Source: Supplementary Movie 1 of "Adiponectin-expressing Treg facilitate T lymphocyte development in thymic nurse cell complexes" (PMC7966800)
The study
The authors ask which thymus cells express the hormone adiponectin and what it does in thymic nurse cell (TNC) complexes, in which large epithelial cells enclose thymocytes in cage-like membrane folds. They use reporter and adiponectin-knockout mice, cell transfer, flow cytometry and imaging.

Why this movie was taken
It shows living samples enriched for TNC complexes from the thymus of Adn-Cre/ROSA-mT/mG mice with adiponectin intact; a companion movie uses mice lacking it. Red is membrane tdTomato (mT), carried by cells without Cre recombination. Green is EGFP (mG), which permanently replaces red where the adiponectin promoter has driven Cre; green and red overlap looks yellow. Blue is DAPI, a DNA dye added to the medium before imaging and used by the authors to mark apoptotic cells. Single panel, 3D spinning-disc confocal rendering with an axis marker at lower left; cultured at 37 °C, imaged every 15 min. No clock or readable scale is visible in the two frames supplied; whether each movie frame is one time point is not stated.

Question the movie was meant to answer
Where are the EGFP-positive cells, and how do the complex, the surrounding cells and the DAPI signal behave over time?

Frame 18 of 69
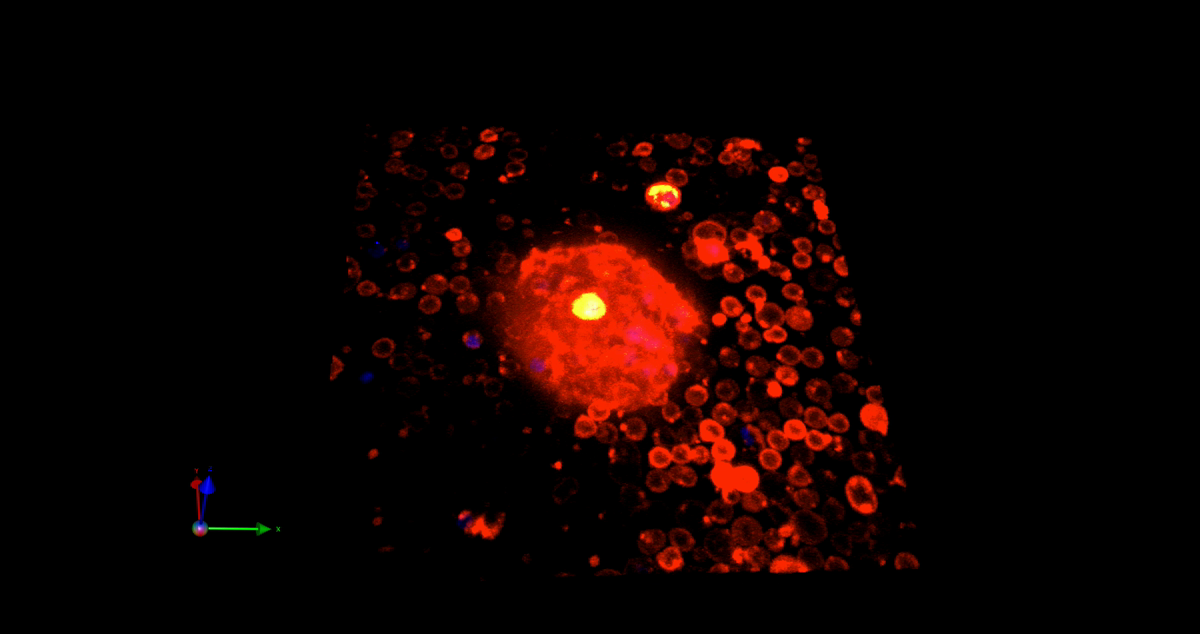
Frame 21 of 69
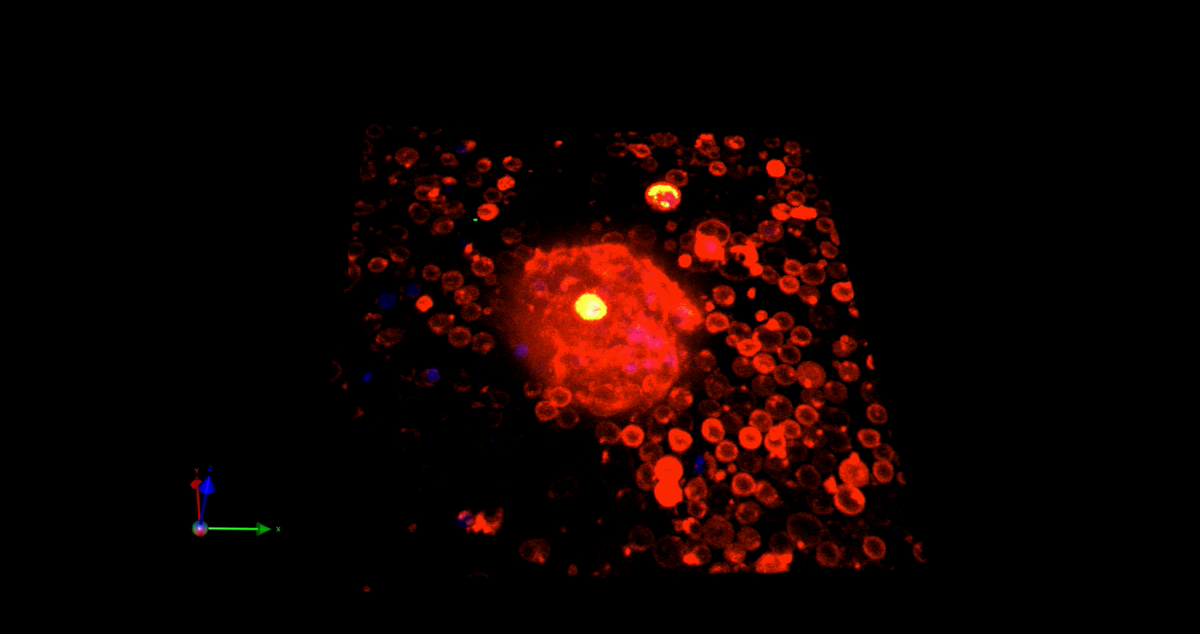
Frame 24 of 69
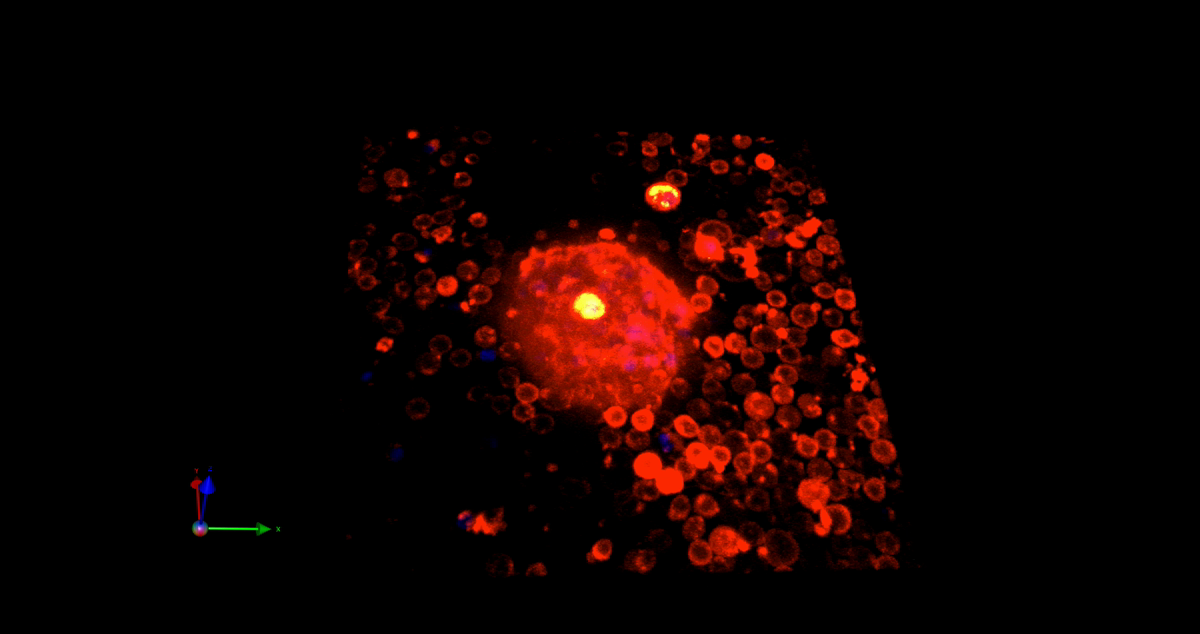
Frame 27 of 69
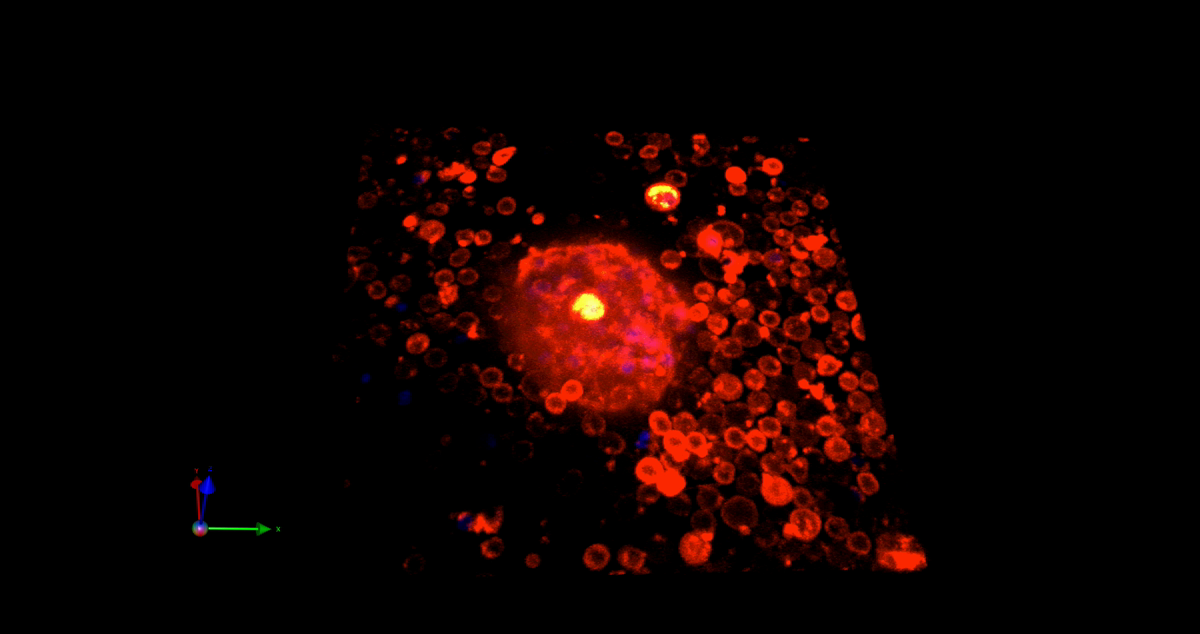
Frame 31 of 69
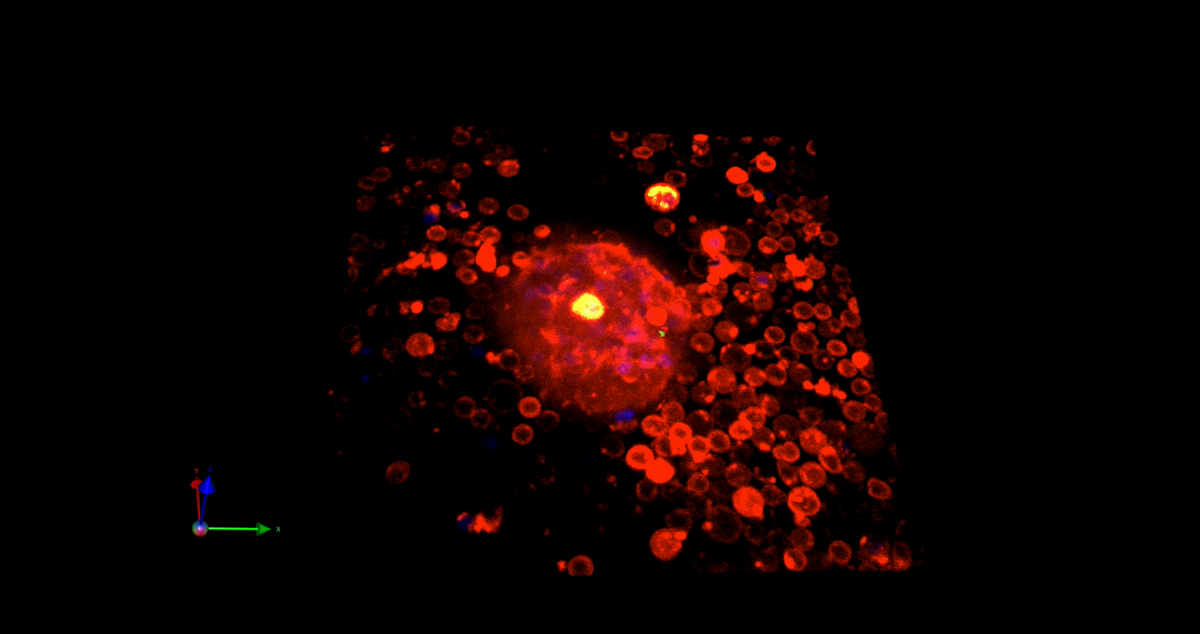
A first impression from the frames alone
Membrane failure concentrates inside the complex while most free thymocytes stay DAPI-negative. Frames show nucleus-sized DAPI spots coming to fill the complex, while most tdTomato-ringed free cells remain unstained in the same medium. A niche linked by other work to thymocyte survival and selection might instead be removing or retaining doomed cells here. Other explanations are low oxygen in a thick aggregate, slow dye entry, a longer sampled depth, or replacement of free cells by drift.

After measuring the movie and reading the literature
Thymus cell clump stains dead before loose neighbours
In one movie of one clump of mouse thymus cells, a dye that marks leaky, dying cells fills almost the whole clump, while loose cells stain later and less, though by the end up to about half of them, mostly those near the clump, carry some dye.

The tests that would decide the cause, namely inert aggregates of equal size, varied oxygen, a death marker and per-cell counts in optical sections, cannot be run on these rendered movies. What follows is one complex in one movie.

The complex does stain earlier and more densely than its surroundings. Nucleus-sized DAPI spots appear at fixed places and cover 0.09 of its projected area at frame 18, 0.59 at frame 36 and 0.93 at frame 69; the free-cell footprint goes from 0.02 to 0.11. The contrast survives a fourfold change of threshold. Area is not a count of cells, however, and depth inflates it inside.

The statement that most free cells stay negative needs narrowing. A sensitive count gives 11 of 99 free objects blue at frame 18, 27 of 120 at frame 36 and 82 of 175 at frame 69. Stained cells cluster near the complex: 35 of 51 close by, 9 of 35 far away. Many have lost their red ring, which hides them from a reader following red. The free crowd also turns over, so free cells are observed for less time.

The cause is inferred. The complex is about 150-170 um across by the paper's grid, far larger than the fixed nurse cells in Figs 8 and 9. A large explanted clump failing in culture is my preferred reading, at about 50%. Against it, oxygen was not measured, no reliable death wave was found, and the brightening is less synchronous than it first looked: a common ramp explains 86% of raw variance but only 50% of local contrast, with half-times spread over frames 13-46. Killing or retention by nurse cells, and slow dye entry, remain open. DAPI shows a leaky membrane, not apoptosis.

The knockout movie is no control here. It shows essentially no DAPI nuclei even among free cells that shrink and fragment, so the stain or its display may be missing. That also weakens the paper's own comparison.

The paper reports the DAPI rise inside complexes but, in what I read, neither plots it nor compares it with free cells. The nearest known result is Vucevic 2002: thymocytes engulfed by a rat nurse-cell line were about 70% apoptotic at 6 h, more than thymocytes alone. Lahoud 1993 reported death in nurse-cell cultures beyond 7 h. What is left as new is a live view in primary tissue and a gradient in the nearby free cells, unexplained.

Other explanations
1. TNC-driven killing or retention of doomed thymocytes, about 22%. For: Vucevic 2002, about 70% of engulfed thymocytes apoptotic at 6 h, more than thymocytes alone; spread of half-times and near-to-far gradient. Against: almost all of the complex area ends positive; thymocytes released from TNCs were 87% viable at 7 h. Untested: no caspase or lineage marker.
2. Slow DAPI entry without death, about 15%. For: slow ramps, 20 ug/ml DAPI for hours. Against: single nuclei differ widely in timing; two attached free nuclei ramp as slowly (24-26 frames), so diffusion into the clump is not required, though slow entry into all cells is still possible.
3. Turnover of free cells by drift, about 8% as sole cause. For: low self-correlation outside. Against: of 2 attached free cells followed, one stayed at 0.1-1.6 through frame 65 and the other reached about 3 by frame 57; n=2 only.
4. Projection depth, unmasking from red saturation or display scaling, about 5% as sole cause. For: thick object, saturation falling 92% to 3%. Against: nuclei appear individually, and contrast survives threshold change.

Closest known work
PMC2276094 (Vucevic 2002; opened, passages), the nearest: rat TNC line, about 70% of internalised thymocytes apoptotic at 6 h, above thymocytes cultured alone. Same: enclosed cells die more. Left as new: a live time course in one primary mouse complex and the near-to-far gradient outside it.
PMC2275925 (Lahoud 1993; opened, passages): isolated mouse TNCs; release in 5-7 h, 87% viable, death beyond 7 h. Differs: no inside-outside time course.
PMC4496231 (opened, passages): DAPI is an exclusion dye and permeabilisation is a late step; it does not identify apoptosis.
PMC7966800 (source; opened): DAPI rise in the complex only.
PMC6187679, PMC7455028 (search openings only): hypoxic or necrotic cores of spheroids.

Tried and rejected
Synchronous death: claimed from raw intensity (86%), withdrawn because local contrast gives 50%. Core-first or rim-first wave: tile and nucleus measures conflict because of depth. Automatic free-cell tracks: most jump between cells. AKO movie as negative control: no DAPI in any compartment. Red bleed-through: blue about 1 where red is about 251. EGFP bleed exists and was masked.

